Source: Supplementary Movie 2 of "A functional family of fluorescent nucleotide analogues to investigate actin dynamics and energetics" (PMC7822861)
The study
The authors test commercial fluorescent ATP analogues, with the dye attached to the base of ATP through a flexible linker, as a way to label actin through its bound nucleotide rather than by modifying actin itself. The work is done in vitro with purified proteins, including rabbit muscle actin; there are no cells.

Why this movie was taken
It is a fluorescence-recovery-after-photobleaching (FRAP) experiment on single actin filaments, imaged by TIRF microscopy near the coverslip. A single greyscale panel shows the ATP-ATTO-488 signal, so bright lines are actin filaments whose subunits carry the fluorescent nucleotide. A segment of a filament is deliberately photobleached. Text in the opening frame reads "ATP-ATTO-488 labeled actin filament". The movie covers 15 min in total, compressed to about 11 s; the exact frame interval and moment of bleaching are not stated. No scale bar is visible in the first or last frame. Exact protein concentrations for this movie are not given.

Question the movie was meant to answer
Can nucleotides exchange along the sides of actin filaments, as judged by the fluorescence of a bleached segment over time?

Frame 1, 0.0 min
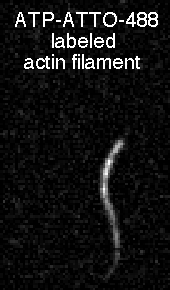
The system is a single filament of purified rabbit muscle actin, a two-stranded helix in which each subunit holds one nucleotide in the cleft between its lobes. From other work, actin monomers exchange this nucleotide fairly readily, whereas polymerization flattens the subunit and speeds ATP hydrolysis. Phosphate leaves over minutes, and the resulting ADP is thought to stay trapped until the subunit leaves the filament, usually from an end. Subunits that took up ATP-ATTO-488 should therefore carry the dye into the filament, and older ones probably now hold its ADP form.

The experiment asks whether that trapping holds along the filament's sides. Bleaching destroys the dye but should leave subunit and nucleotide in place, so recovery within the segment would require dark nucleotides to be swapped for fluorescent ones from solution. New subunits at the ends would instead lengthen the filament.

Here the filament is labelled along essentially its whole length, with no clear bleached gap, so this is probably the pre-bleach state. Its signal is strongest through the upper bend and fades toward the lower end, which could reflect uneven labelling, or illumination and height in the TIRF field. One frame cannot show whether either end is growing, or which is barbed.

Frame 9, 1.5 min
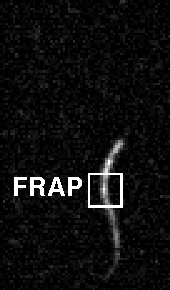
The filament has not visibly changed: it still carries ATP-ATTO-488 through the segment now marked for bleaching, so this is still the pre-bleach state. Even the background speckle matches the opening frame, so this is probably the same image held on screen, and it is not evidence that the label or the ends were stable for 1.5 min.

The choice of segment does matter. It lies in the filament's interior, with labelled actin on both sides, so subunits joining or leaving at either end could not directly refill it. Actin subunits are also held by contacts with their neighbours along and across the two strands. Unlike proteins in a membrane, they should not diffuse in from the unbleached flanks. Signal returning here would therefore point to nucleotide exchange within subunits, or less likely to subunit replacement, filament breakage and reannealing, or a second filament binding alongside.

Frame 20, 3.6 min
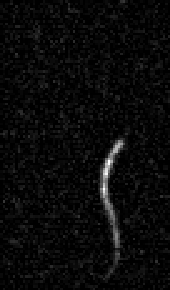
The filament is still in its pre-bleach state: with the marker box gone, ATP-ATTO-488 signal runs unbroken through the target segment and into both flanks. The filament's outline, its bright spots and the background speckle are all the same as before, so this is almost certainly still the held opening image. It therefore tells us nothing about nucleotide exchange, subunit turnover or growth at the ends, and the labelled minutes so far probably don't correspond to time the actin actually experienced.

What it does give is the baseline. The segment includes some of the most strongly labelled actin, while the flank toward the lower end is dimmer. Any recovery should therefore be judged against the segment's own starting signal, with the flanks showing how much dye is lost to imaging alone. If subunits keep their nucleotide trapped, the segment should stay dark after bleaching while the flanks remain labelled.

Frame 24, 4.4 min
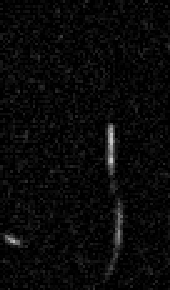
The dye has now been destroyed in an interior stretch of the filament, splitting the ATP-ATTO-488 signal into two labelled flanks. The loss appears abruptly, in the first frame after the held image, and leaves about 15% of the starting signal, as expected for a bleaching pulse. The actin itself is probably intact: the flanks stay aligned with a similar spacing while the filament bends, as if the dark subunits still join them, although a break cannot be strictly excluded.

The dark stretch shows no clear recovery so far. Its faint signal is already there in the first bleached frame, so it is more likely dye that survived the pulse than newly bound nucleotide. It is still too early to rule out slow exchange.

The upper flank swings and straightens more than the lower part, probably through thermal bending of a loosely held filament. It is also already lengthening: measured from the bright spot beside the dark stretch, it gains about a fifth within these few frames, so subunits are probably joining the upper end. A short labelled filament, with both its ends in view, appears nearby and probably drifted in from solution.

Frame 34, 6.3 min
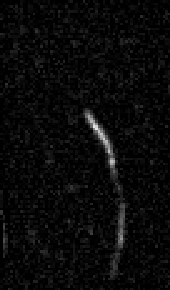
The filament keeps growing at its upper end, while its bleached interior stays dark. Measured from the bright spot beside the bleached stretch, the upper flank lengthens steadily to roughly one and a half times its earlier length, even as it swings and curves. An end merely dipping in and out of the TIRF field should fluctuate instead. The lower end shows no clear growth, so the upper end is probably the barbed end, which elongates about ten times faster in other work (PMC4375888).

The added actin carries ATP-ATTO-488, so labelled subunits are still available and incorporate at the tip. That makes the dark segment more informative: its faint residual signal shows no increase beyond frame-to-frame noise, consistent with nucleotide staying trapped along the sides, though slow exchange remains possible. This faint signal follows the bend between the flanks, supporting an intact filament.

A filament end now swings in and out at the edge of view. More of it shows than the short drifter could have gained at the tip's growth rate, so it is probably the end of another, longer filament.

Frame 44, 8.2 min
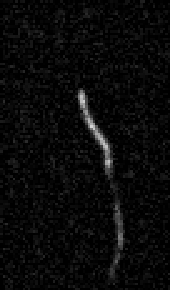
The filament keeps elongating from its upper end, while its bleached interior shows no sign of refilling. The upper flank, followed along its changing curve from the bright spot beside the bleached stretch, lengthens steadily by roughly a third. That spot keeps its distance from the dark region, so the new subunits are joining at the tip. The lower end still shows no clear growth, which again fits its being the pointed end.

The new actin is about as bright as the older part of this flank, so the supply of labelled subunits has not obviously run down. The bleached stretch nevertheless keeps only its faint, flickering residual signal, so nucleotide exchange along the sides is undetectable so far. Very slow exchange could still be hidden by gradual dye loss, as the lower flank may be dimming slightly.

The growing arm now bends into a shallow S, probably thermally, as the longer free end is less constrained. The aligned flanks keep their spacing, consistent with an unbroken filament.

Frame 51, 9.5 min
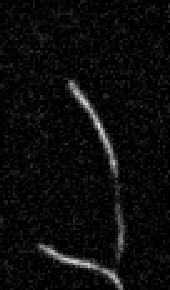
The filament goes on adding subunits at its presumed barbed end at much the same pace, and its bleached interior still does not refill. Measured along its curve from the bright spot beside the dark stretch, the upper flank gains a further fifth or so in length. A near-constant rate suggests that free labelled actin is not yet limiting. The bleached subunits keep only their faint, flickering residual signal, so many subunits have joined the tip without detectable nucleotide exchange along the side.

A second, brightly labelled filament appears abruptly beside the lower end, already long. Polymerization could not build it that fast at the rate seen here, so it must have swung or settled into the TIRF field; it may be the neighbour seen earlier. It reaches the lower tip, where overlap cannot be told from contact, and this now obscures any slow growth or loss there. It lies clear of the bleached stretch, so it does not confound the recovery test.

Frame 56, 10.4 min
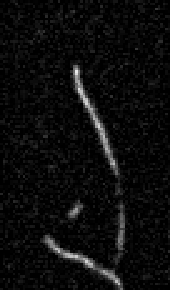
The filament's presumed barbed end is still adding labelled actin, while the bleached interior remains dark. Followed along its bends, the upper flank gains roughly a tenth in length, about the same pace as before. The hook near its tip comes and goes between frames, so it is probably thermal bending of newly added, unanchored filament. The bleached stretch keeps its length and shows only faint, flickering residual signal, again giving no detectable sign of nucleotide exchange along the side.

The second filament stays beside the lower tip, so it has probably settled near the coverslip. Its visible end wiggles without clear lengthening, as expected if that is the pointed end, though the interval is short.

A short labelled filament also enters and changes position and orientation between frames, as expected for free diffusion and tumbling. It never reaches the bleached stretch, so it does not affect the recovery reading, but it shows that short filaments could reach the segment and mimic recovery.

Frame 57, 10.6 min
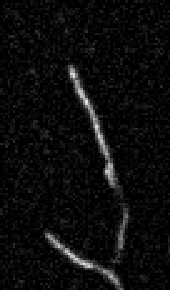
A short labelled filament has probably come to lie alongside the upper flank, overlapping the edge of the bleached stretch. The one that was diffusing free nearby is gone from its earlier place. In its stead the flank is thicker and brighter over about that filament's length, offset to one side, and the bright signal now reaches roughly a third of the way into the dark region.

This is the false recovery anticipated earlier. Nucleotide exchange should brighten the bleached subunits gradually all along the segment, not abruptly from one edge, and the rest of the stretch keeps only its faint residual signal. Whether the two filaments are bundled, perhaps by a crowding agent if the buffer contains one, or merely crossing in projection needs later frames.

The filament bends more sharply across the dark stretch, with the flanks still joined by faint signal, so it is probably unbroken. The interval is too short to judge tip growth.

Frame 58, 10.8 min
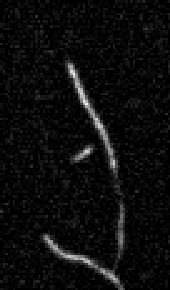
The short labelled filament has come away from the long one, so the brightening at the edge of the bleached stretch was an overlap rather than nucleotide exchange. A filament matching the length of the thickened region now lies free beside the upper flank at a steep angle. The flank is back to single-filament width, and the bleached stretch has regained its full dark length with only its faint residual signal. Nucleotide taken up by the subunits should have stayed in place, whereas this signal left with the visitor.

The brief association argues against stable bundling. The two filaments probably crossed in projection or touched weakly. This does not decide whether a crowding agent is present: the methylcellulose often added in such assays can slow diffusion at low concentration and alters filament organization only at higher ones (PMC2443286).

The long filament now curves smoothly through the dark stretch, so the earlier sharp bend was probably a passing thermal shape, perhaps exaggerated by the overlap. Its aligned flanks still suggest an unbroken filament. The interval is too short to judge growth at the tip.

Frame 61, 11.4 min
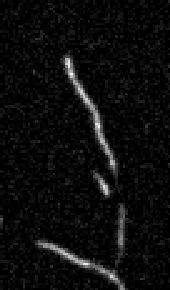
The bleached actin still shows no sign of taking up fresh nucleotide: its stretch keeps its length between the two labelled flanks, and its faint residual signal flickers and is now barely detectable. The upper flank is a few percent longer, in keeping with the earlier pace of tip growth.

The short labelled filament keeps moving and rotating beside the long one, nears or touches the edge of the dark stretch, moves off, and now lies next to it, clearly separate. No label stays behind, which again supports passing contact rather than binding or exchange. The visitor has also roughly doubled in visible length since it settled into view, at about the same pace as the long filament's tip. Some of this could be a tilted filament lying flatter, but it is probably elongating too, which suggests a young filament recently nucleated in solution.

It has remained in focus within about its own length of the long filament, although a short filament in plain buffer should soon diffuse out of the TIRF field. A crowding agent such as methylcellulose could slow filaments and hold them near the coverslip without bundling them. The second filament's free end straightens without clear growth, probably thermally.

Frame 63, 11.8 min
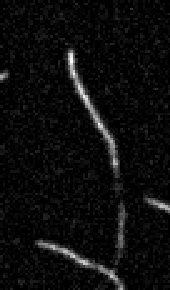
The bleached actin still does not refill. A faint patch shows again within the dark stretch, traceable between the flanks, but it is no brighter than the residual signal that has flickered there since bleaching. Surviving dye explains it better than newly bound nucleotide, and its alignment with both flanks again supports an unbroken filament.

The short labelled filament turns and moves away from the dark stretch, then is gone from that side, leaving no label behind. A labelled end now projects into view on the other side of the long filament, and a fragment shows at the far edge. Either could be the departed visitor, but both are cut off by the edge of view, so I cannot say which, or whether it crossed over. If a crowding agent is present, it evidently slows filaments without immobilizing them.

The growing flank relaxes from its wavy shape into a smoother curve and is a few percent longer, consistent with continued tip growth but near the measurement limit.

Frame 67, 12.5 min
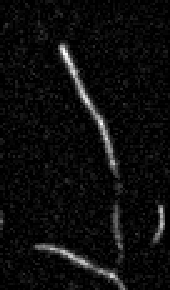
The bleached actin still holds its dark nucleotides. A faint patch keeps reappearing at about the same distance from the bright spot at the base of the upper flank, without clearly brightening or spreading. A fixed spot like this fits dye that survived on particular subunits, whereas exchange should gradually raise signal along the whole stretch. The patch also follows the filament as the bend there shifts and relaxes, again supporting an unbroken filament.

The upper flank straightens and is roughly 5% longer along its curve, so labelled subunits are still joining the presumed barbed end. The actin added since about 11 min is also about a third brighter than the older part of this flank. Probably more of the free subunits now carry the dye, although a newer end lying closer to the coverslip could also look brighter. The second filament's free end swings without clear lengthening.

The labelled end beside the dark stretch leaves view, then a short, curved filament drifts in beside the lower flank with both ends visible. Its length would fit the earlier visitor after continued growth, but excursions out of view prevent identification. It stays clear of the bleached subunits.

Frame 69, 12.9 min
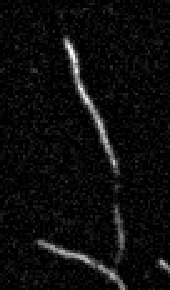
The bleached actin still shows no recovery: its faint patch persists at the same site and is no brighter than before, so new nucleotide is not accumulating there. The upper flank gains about 4% along its curve, consistent with continued growth, and its newest actin stays about a third brighter than the older part. The brightness step keeps its place along the filament as the flank bends, so it probably reflects how much dye each subunit brought in. If free subunits are still gaining dye, some ATP-ATTO-488 should remain in solution for exchange, but its concentration is not shown.

The flank first straightens, then a bend appears near the tip, probably from thermal motion. The lower end hooks toward the second filament without clear growth or loss, and a small gap remains, so attachment is not established. The second filament's free end also keeps its length, again compatible with a pointed end.

The short filament flexes and drifts partly out of view, clear of the bleached subunits.

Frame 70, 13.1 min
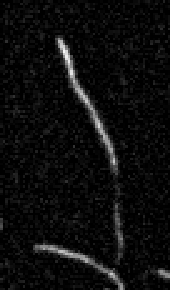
The bleached actin still holds dark nucleotides, and little else changes over this short interval. Its residual signal looks more like a thin, very faint trace between the flanks than a distinct patch, but it is no brighter than the earlier flicker. An even trace is the pattern slow exchange would give, yet a single faint frame cannot show that. Over the preceding frames the signal has stayed highest at the same site in the middle, which still favours surviving dye, with noise or small height changes in the TIRF field blurring it here. The trace does join the two flanks, again supporting an unbroken filament.

The upper flank swings sideways and bows smoothly into the bleached stretch, probably through thermal bending. Its length changes by no more than a percent or two, too little to claim growth. The lower end loses its hook while a gap to the second filament remains, which argues against stable attachment there. The second filament's free end bends without clear lengthening, and the short filament, still partly out of view, stays clear of the bleached subunits.

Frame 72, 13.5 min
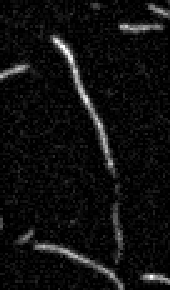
The bleached actin still shows no nucleotide exchange. Its residual signal is a thin trace and then a small patch again, no brighter overall, so noise or height changes explain the switching better than dye moving or accumulating. The upper flank is about 4% longer along its curve from the bright spot at its base. This is close to the measurement limit but matches the earlier pace of tip growth, and the new hook near the tip is probably thermal bending.

The main change is that several more labelled filaments enter the TIRF field. Those near the growing tip appear at lengths the tip would need minutes to build, so they must have drifted in or settled. A small, dim one appears beside the second filament's free end, but that end keeps its length, which argues against a severed fragment. More arrivals may reflect ongoing nucleation and growth in solution, though drift alone could explain them. None overlaps the bleached subunits, so the recovery reading stays clean.

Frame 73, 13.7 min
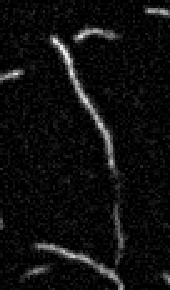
The bleached actin still shows no nucleotide exchange: only a thin, barely detectable trace joins the flanks, within its earlier flicker. The growing flank gains no measurable length over this short interval, and merely bows more near its base through thermal bending.

Most of the change is in the loose filaments. A straight one near the growing tip has probably moved closer and bent into an arch of similar length. A gap remains, so annealing to the tip is not seen. Its far end fades, perhaps because it tilts out of the TIRF field. The small, dim filament by the second filament's free end is gone, and a longer, faint one appears on that filament's other side. They could be the same filament lying flatter, but I cannot confirm it.

The lower flank looks fainter and its end almost reaches the second filament. With that end's length unchanged within error, dye loss or a small height change explains the dimming better than subunit loss.

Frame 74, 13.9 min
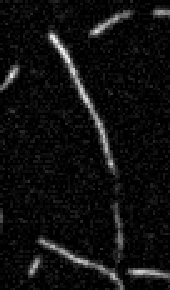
The bleached actin still keeps its dark nucleotides: its stretch is the same length and shows only a faint patch near the middle, no brighter than the earlier flicker. The growing flank straightens as its bend relaxes, probably thermally, with no measurable change in length, so this short interval says nothing about tip growth.

The loose filaments again account for most of the change. The arched one unbends and moves away from the growing tip at about the same length, so its approach did not lead to annealing. The one by the second filament's free end turns and looks shorter and brighter, perhaps because part of it tilts out of the TIRF field, though a different filament is possible.

A filament end seen earlier at the edge of view has probably slid inward toward the lower end, much farther than tip growth could carry it. Such lengthwise motion would suit a crowded solution. A gap remains, so contact is not established.

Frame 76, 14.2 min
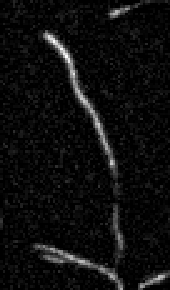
The bleached actin still shows no nucleotide exchange: only a thin, very faint trace joins the flanks, no brighter than before, and the dark stretch keeps its length. The growing flank bends into a shallow S, probably thermally. It is about 4% longer along its curve, which fits continued tip growth but is near the measurement limit.

The clearest change is at the second filament's free end. A short labelled filament, probably the one that was turning nearby, first lies almost end to end with it, then swings alongside and overlaps it. The second filament keeps its length, so this was close approach without annealing. The resulting fork looks like a branch, but it formed by a ready-made filament moving in. A crowding agent, if present, could favour such side-by-side pairing, though one frame cannot separate bundling from passing overlap.

The filament near the lower end turns away, widening its gap, so no annealing is seen there either.

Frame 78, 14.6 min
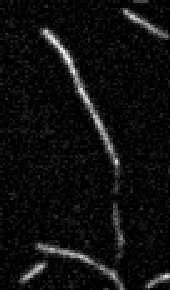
The bleached actin ends this interval still dark: a faint patch sits within the stretch, no brighter than the flicker seen since the pulse, and the dark stretch keeps its length. Tip growth has carried on throughout the post-bleach period, so labelled subunits join the presumed barbed end while side exchange stays undetectable. That fits nucleotide trapped in the subunit cleft, although slow exchange or little free ATP-ATTO-488 could also hide recovery. Over this short interval the growing flank gains only a few percent along its curve, in line with its earlier steady pace; its bend near the tip sharpens and then relaxes, probably thermally.

The short filament pulls away from the second filament, then turns to a steep angle, leaving that filament's length unchanged. Their pairing was therefore a passing overlap or weak contact, neither a branch nor a stable bundle. Near the growing tip, a loose filament bows and straightens without touching it. If a crowding agent is present, it confines filaments without locking these two together.

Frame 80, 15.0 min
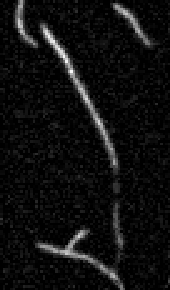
The bleached actin ends the movie without detectable nucleotide exchange: its dark stretch keeps its length, and the faint patch within it stays in the range of flicker seen since the pulse. The growing flank straightens and is a few percent longer along its curve, which fits continued tip growth but is near the measurement limit.

The short filament, probably the one that was turning nearby, is now on the other side of the second filament, with one end meeting its side. It holds a similar pose in two successive frames. A brighter junction at first suggests overlap, and this then fades. The shape mimics a branch, but an already formed filament arriving explains it better than growth from the side. Weak contact or chance crossing remain possible, and the second filament's length is unchanged.

A hooked filament also enters beside the growing tip, already long, so it must have drifted in. A gap remains, so annealing is not seen.

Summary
Each actin subunit holds one nucleotide in its cleft, so subunits carrying ATP-ATTO-488, or its hydrolysis product, make the filament fluoresce. The opening image is held until 3.6 min, so labelled times may not be real elapsed times; if the 15 min covers only the frames after it, they are about 15 s apart. At 3.8 min bleaching has destroyed about 85% of the signal in an interior stretch, leaving two labelled flanks that stay aligned as they bend, which suggests an unbroken filament. From then to 15.0 min that stretch stays dark, with only a faint, flickering patch at a fixed site. Meanwhile labelled subunits join the upper tip, probably the barbed end. That flank roughly doubles in length between 8.2 and 15.0 min, with no obvious slowing, and the actin added after about 11 min is about a third brighter. A second filament appears beside the lower end by 9.5 min. A short filament, probably growing itself, overlaps the dark stretch's edge at 10.6 min, mimicking recovery, and is clear of it by 10.8 min. More loose filaments enter by 13.5 min, without visible annealing.

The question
I saw no detectable nucleotide exchange along the filament's side. Across all clear post-bleach frames the bleached stretch changes by about −2 ± 1% of its starting signal, while the lower flank loses about 7%; a steady recovery of 5% should have shown. The growing tip shows that labelled subunits remain available, and the 10.6 to 10.8 min brightening left with a passing filament. The movie answers the question partly: it argues against fast or extensive exchange over these minutes, but follows one filament, does not show how much free ATP-ATTO-488 was present, and cannot exclude slower exchange. The companion movie, with 0.25 μM free ATP-ATTO-488 and a second label on actin, agrees: the oldest end of a tracked filament stays almost without nucleotide signal from about 10 to 30 min while its new end is bright.

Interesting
1. The filament grows persistently from one end at a near-constant rate, so labelled actin is probably not limiting. I am confident of the growth, less so of barbed-end identity. The brighter recent actin probably means that more free subunits carry dye, but height could contribute. Capping protein should stop the growth, and a second label on actin would separate dye content from height.

2. The lower flank is dimmer than the upper, although a second filament beside its tip is bright, so weak illumination is not the cause. It is probably older actin, built when fewer subunits carried dye, as the companion movie suggests. Its last part also dims by about a quarter and looks shorter late on. Slow pointed-end loss is possible, but height or the neighbouring filament could explain it; my confidence is low. Tracking isolated, doubly labelled filaments would separate these.

3. Loose filaments linger near the coverslip and approach others without annealing, and one forms a branch-like junction at 15.0 min. A crowding agent could confine them, while the junction is probably weak contact or crossing. I am fairly sure it is not a true branch, since the filament arrived ready-made. Changing crowding-agent concentration, or tracking such junctions for longer, would test this.

